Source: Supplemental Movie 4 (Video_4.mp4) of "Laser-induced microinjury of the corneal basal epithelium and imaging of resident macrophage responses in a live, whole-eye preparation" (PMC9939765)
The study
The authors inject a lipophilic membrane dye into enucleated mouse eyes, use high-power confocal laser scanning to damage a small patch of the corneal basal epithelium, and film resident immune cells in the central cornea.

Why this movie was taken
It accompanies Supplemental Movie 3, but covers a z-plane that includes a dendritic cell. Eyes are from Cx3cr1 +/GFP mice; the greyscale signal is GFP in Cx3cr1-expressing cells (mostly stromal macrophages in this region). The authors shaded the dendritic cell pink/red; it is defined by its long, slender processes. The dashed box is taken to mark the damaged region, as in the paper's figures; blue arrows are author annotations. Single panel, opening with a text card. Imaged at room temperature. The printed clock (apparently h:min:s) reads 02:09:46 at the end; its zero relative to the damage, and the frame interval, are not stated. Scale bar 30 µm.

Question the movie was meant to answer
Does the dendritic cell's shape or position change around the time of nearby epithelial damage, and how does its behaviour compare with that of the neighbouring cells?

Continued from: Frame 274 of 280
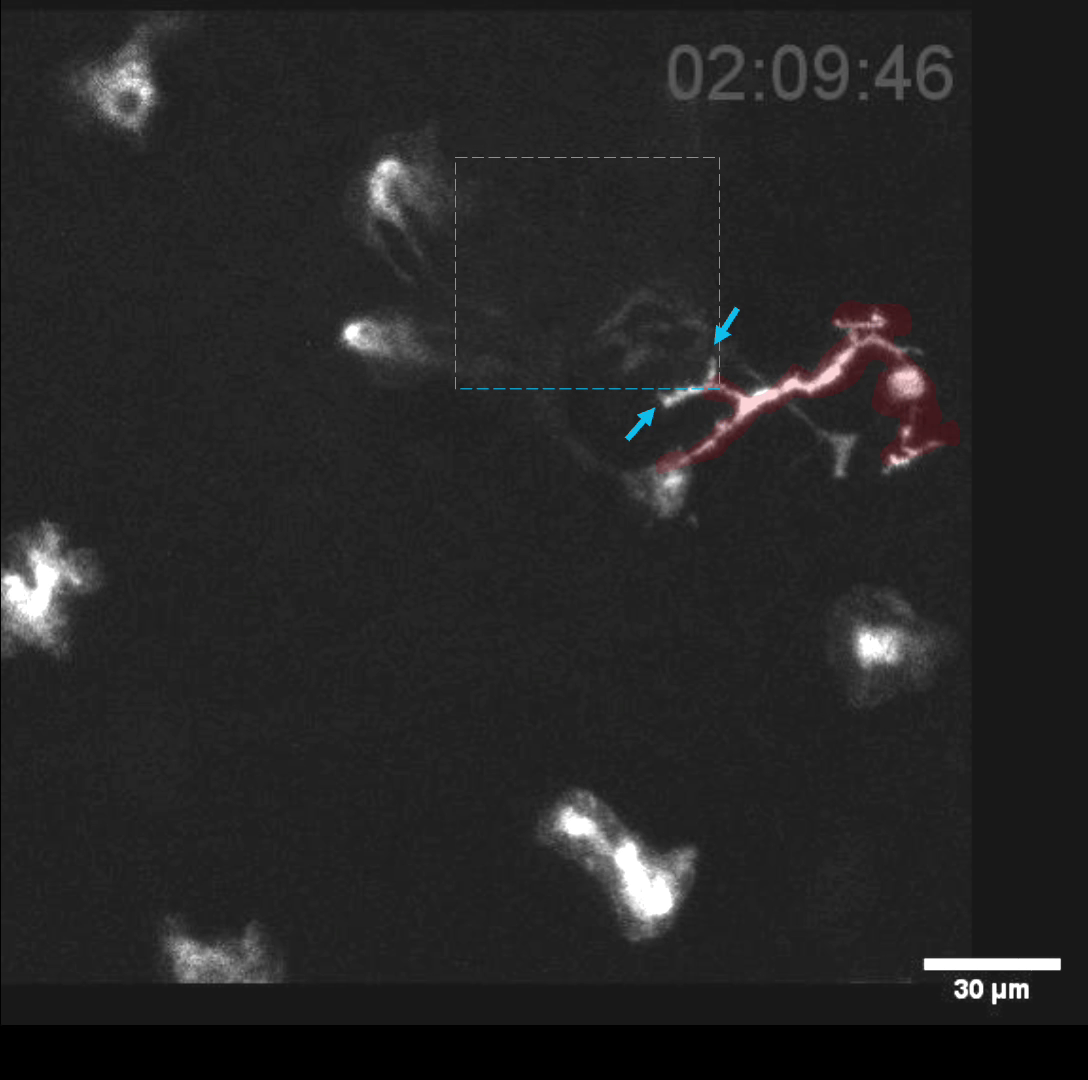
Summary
Resident Cx3cr1-GFP cells survey the cornea by extending and retracting processes, probably through actin turnover; in other work, injured corneal epithelium releases ATP (PMC3232242), a possible cue. The dendritic cell began with one side branch touching the damage zone and changed little through 5 minutes. From about 13 to 18 minutes that branch lengthened and forked; it dimmed near 34 minutes and forked again by 50–58 minutes. Its inner prong lengthened by about 1:21, and its border prong reached the arrow by about 1:54 and held to the end (2:09:46). From about 58 minutes the thick body slimmed from roughly 5 to 2–3 µm while the fork filled from about 1 to 4 µm, so cytoplasm probably moved toward the zone. The cell's outline and long process stayed put.

Presumed macrophages did more. The sheet-like neighbour pushed about 15 µm to the border by 18 minutes, crossed it by about 21, and had fingers roughly 13 µm inside at 42 minutes and 24 µm at 82, while its rear thinned to a strand. Others bordering the zone extended arms from different sides. Distant cells remodelled without a common direction. Much fading and reappearance, shared by several cells and by the companion plane, probably reflects changing focus.

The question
The movie answers this partly. The dendritic cell changed shape without migrating: one branch near the zone became two persistent prongs (compare frame 129 with 219, 238 and 274). The border tip advanced about 11 µm in two hours and the inner prong grew about 6 µm, with bulk shifting toward their fork. The sheet-like macrophage shifted much of its visible mass toward and into the zone (frames 171–238). The dendritic cell thus responded more slowly and modestly than bordering macrophages, while distant cells showed no sustained directed reach; the authors label one transient zone-facing projection, at 20–23 minutes, as belonging to a non-responding cell.

The cause remains open. In the paper's undamaged corneas, macrophages ruffle their edges for 56 minutes without such directed extension, and another damaged eye (Movie 5) shows a bordering cell growing into the zone, so the macrophage response is probably injury-driven. For the dendritic cell there is no clear undamaged counterpart, its branch touched the zone at the start, and small extensions also appeared facing away. The interval between laser and clock zero is not given. In other work, central corneal dendritic cells in naïve mice are relatively static with long dendrites (PMC7227427), so little migration is expected at baseline.

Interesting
The sheet-like macrophage keeps a forked tail in place while its front lies across the border (frames 219–274). The tail is probably adhered to matrix: the dye-labelled nerve in the companion plane runs under the fan-bearing macrophage, and none is seen at the tail. The persistence is clear, the anchor a guess. Collagen labelling, with integrin or myosin inhibition, would test it.

Macrophage arms from two sides meet or overlap at the near border (frame 219). Resident macrophages elsewhere cloak small lesions (work cited in PMC8648768), so this could be partial cloaking. Confidence is low to moderate, because depth and focus limit it. Fast z-stacks and ATP degradation or purinergic receptor blockade would help.

A bulb within the dendritic cell's shading is joined to the sheet-like macrophage by an arm from the start, and becomes rounder and more sharply outlined as that arm thins away (frame 129 versus 274). It may be the macrophage's cell body, left behind as the front advances, rather than part of the dendritic cell. The two shaded and unshaded cells could even be one. The rounding and the arm are fairly clear in both planes; the ownership is a guess. Membrane and nuclear labelling in three dimensions, plus MHC class II staining, would distinguish these.

